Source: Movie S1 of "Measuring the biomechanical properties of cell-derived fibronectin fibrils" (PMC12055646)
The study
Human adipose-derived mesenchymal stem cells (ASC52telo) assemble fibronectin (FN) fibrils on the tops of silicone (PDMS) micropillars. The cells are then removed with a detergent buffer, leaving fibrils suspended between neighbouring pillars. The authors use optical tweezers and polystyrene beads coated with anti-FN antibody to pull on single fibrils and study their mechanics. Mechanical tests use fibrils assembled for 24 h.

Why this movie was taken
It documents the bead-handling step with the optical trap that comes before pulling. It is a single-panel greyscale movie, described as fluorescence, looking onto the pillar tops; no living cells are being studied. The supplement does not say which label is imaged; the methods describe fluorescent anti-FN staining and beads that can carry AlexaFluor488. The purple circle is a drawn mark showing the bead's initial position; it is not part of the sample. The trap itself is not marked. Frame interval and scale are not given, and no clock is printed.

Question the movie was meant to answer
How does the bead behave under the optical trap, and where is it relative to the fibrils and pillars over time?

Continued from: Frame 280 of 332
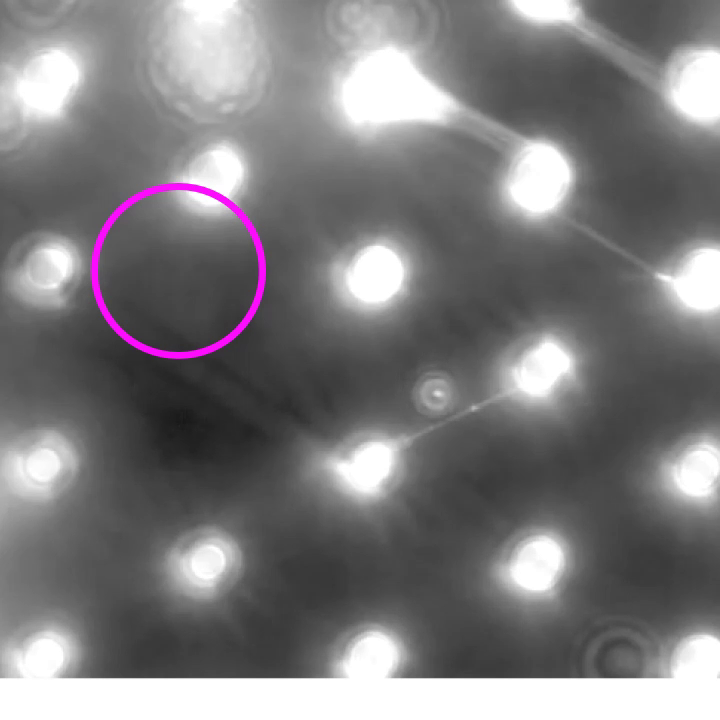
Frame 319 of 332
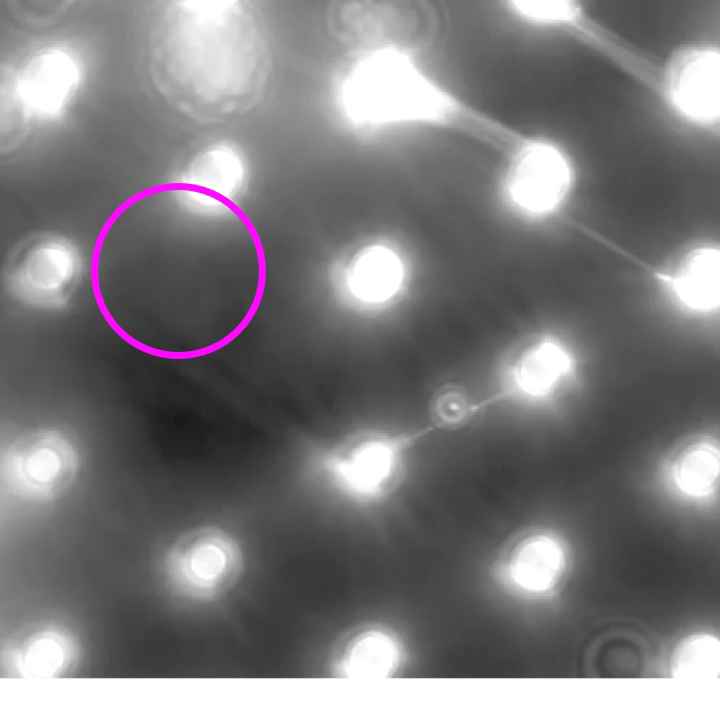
The bead reaches the suspended fibronectin fibril in projection, which makes an antibody bond possible, though the movie does not show that one has formed. It moves little at first, makes a quick step covering most of the distance, holds nearly still for about half the interval, then takes a small final step. The total is about 11% of the pillar spacing, again fitting a trap moved in stages.

The bead's path slants toward the bright spot instead of staying almost square to the fibril as I described before. Its centre is now about 6% of a pillar spacing from the fibril and its outer ring overlaps the span, just on the anchoring-pillar side of the spot. The rings enlarge its apparent edge, and it may still sit above or below the fibril.

The fibril stays straight and its spot does not shift, so no load is visible. A pause here could give the antibodies time to bind fibronectin, but that purpose is a guess; only deflection of the fibril as the bead moves away would demonstrate capture.

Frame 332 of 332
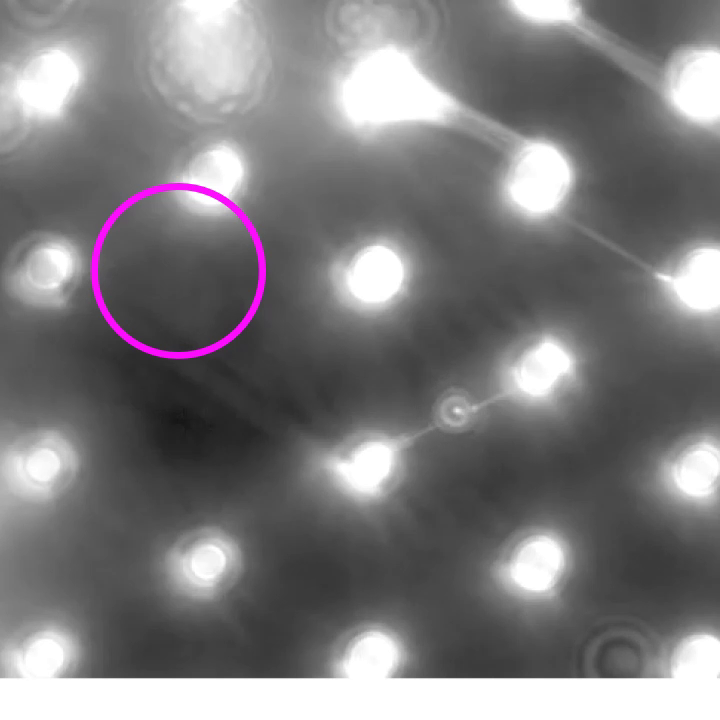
The bead ends the movie almost on top of the suspended fibronectin fibril, where its antibody coat could bind if the two are also at the same height. It stays still for about the first two-thirds of the interval, then makes two small moves totalling roughly 3% of the pillar spacing; the larger comes with the last picture and is nearly square to the fibril. This is again what a bead placed by a trap moved in stages should do.

The bead's centre is now only about 3% of a spacing from the fibril, just on the anchoring-pillar side of the bright spot. The authors' caption describes the bead as being moved into contact with a fibril, and this overlap agrees with that, but a flat view cannot confirm touch. The fibril still runs straight and its spot stays put. A rigid bead pressed sideways into a thin fibril should bend it, so the bead probably overlies or underlies it, perhaps touching lightly.

The movie therefore shows controlled delivery of the bead from an open gap to a chosen fibril, but not capture. Binding, and any measure of fibril stiffness, would need a subsequent pull.

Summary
Fibronectin fibrils assembled by stem cells still bridge some micropillars after detergent extraction. With no living cells to pull or remodel them, the visible fibrils kept their paths and anchorage from frame 1 to 332. The active element is an optical trap, unseen here, which appears to carry an antibody-coated bead against fluid drag.

Frames 1–76 repeat one still picture, and later pictures refresh only about every four frames, so the observed hold of the bead runs from frame 77 to 133. It began moving by frame 137. It travelled in uneven steps, with its longest single step by frame 159, a pause until 171 and a slow restart during 172–193. It lay almost midway between two pillars at frame 224 and entered the gap spanned by a fine fibril by frame 228. Its approach slowed during 237–280, and it overlapped the fibril in projection by frame 319. At frame 332 its centre lay about 3% of a pillar spacing from the fibril, roughly 1.5 spacings from its start. Neither deflection nor binding was visible. Frame interval is unknown, so true speeds cannot be given.

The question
The movie answers the question clearly for lateral position and partly for behaviour under the trap. The bead starts far from any sharply focused fibril (through frame 133), travels between pillars without visibly catching on them (137–228), and ends over one suspended fibril beside its bright spot (319–332). Its holds, turns and restarts fit a steered trap and argue against firm sticking, diffusion or steady flow. The trap is unmarked, so bead lag and trapping force cannot be measured. Similar rings suggest a nearly steady height, less certain at frame 198, but do not show whether bead and fibril are level. The authors' caption calls the end state contact; this movie alone does not show antibody binding or fibril stiffness. The companion Movie S2 supplies the missing test: in the same field, a bead repeatedly bows this fibril sideways by roughly a tenth of a pillar spacing, with the fibril bent at the bead, as expected once it is attached.

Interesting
The fine fibril carries a bright spot that stays fixed along its span. It could be a local thickening, a junction or attached debris. I am confident it is stationary, but unsure what it is. Super-resolution or electron microscopy could identify it, and pulling on either side could show whether it changes local stiffness.

A broad strand and a much thinner fibril meet at one shared pillar and run nearly in line across three pillars. One cell may have pulled along this axis, laying down different amounts of fibronectin in each span. This is a moderate-to-low confidence guess. Imaging labelled fibronectin and actin during assembly, before cell removal, would test it.

The pillar anchoring the spotted fibril also bears a short, tapering projection on its opposite side. It continues as a very faint, straight, blurred band toward a pillar nearly two spacings away, and Movie S2 shows the same band. A long strand lying out of focus is therefore more likely than a broken stub, with moderate confidence. A focal series would settle its height and whether it reaches the far pillar.

Two rounded, granular bodies stay beside pillars at the edge of the field and are still there in Movie S2. They could be cell remnants that survived extraction, or other debris; confidence is low. Staining for DNA, membrane and actin after detergent treatment would tell.

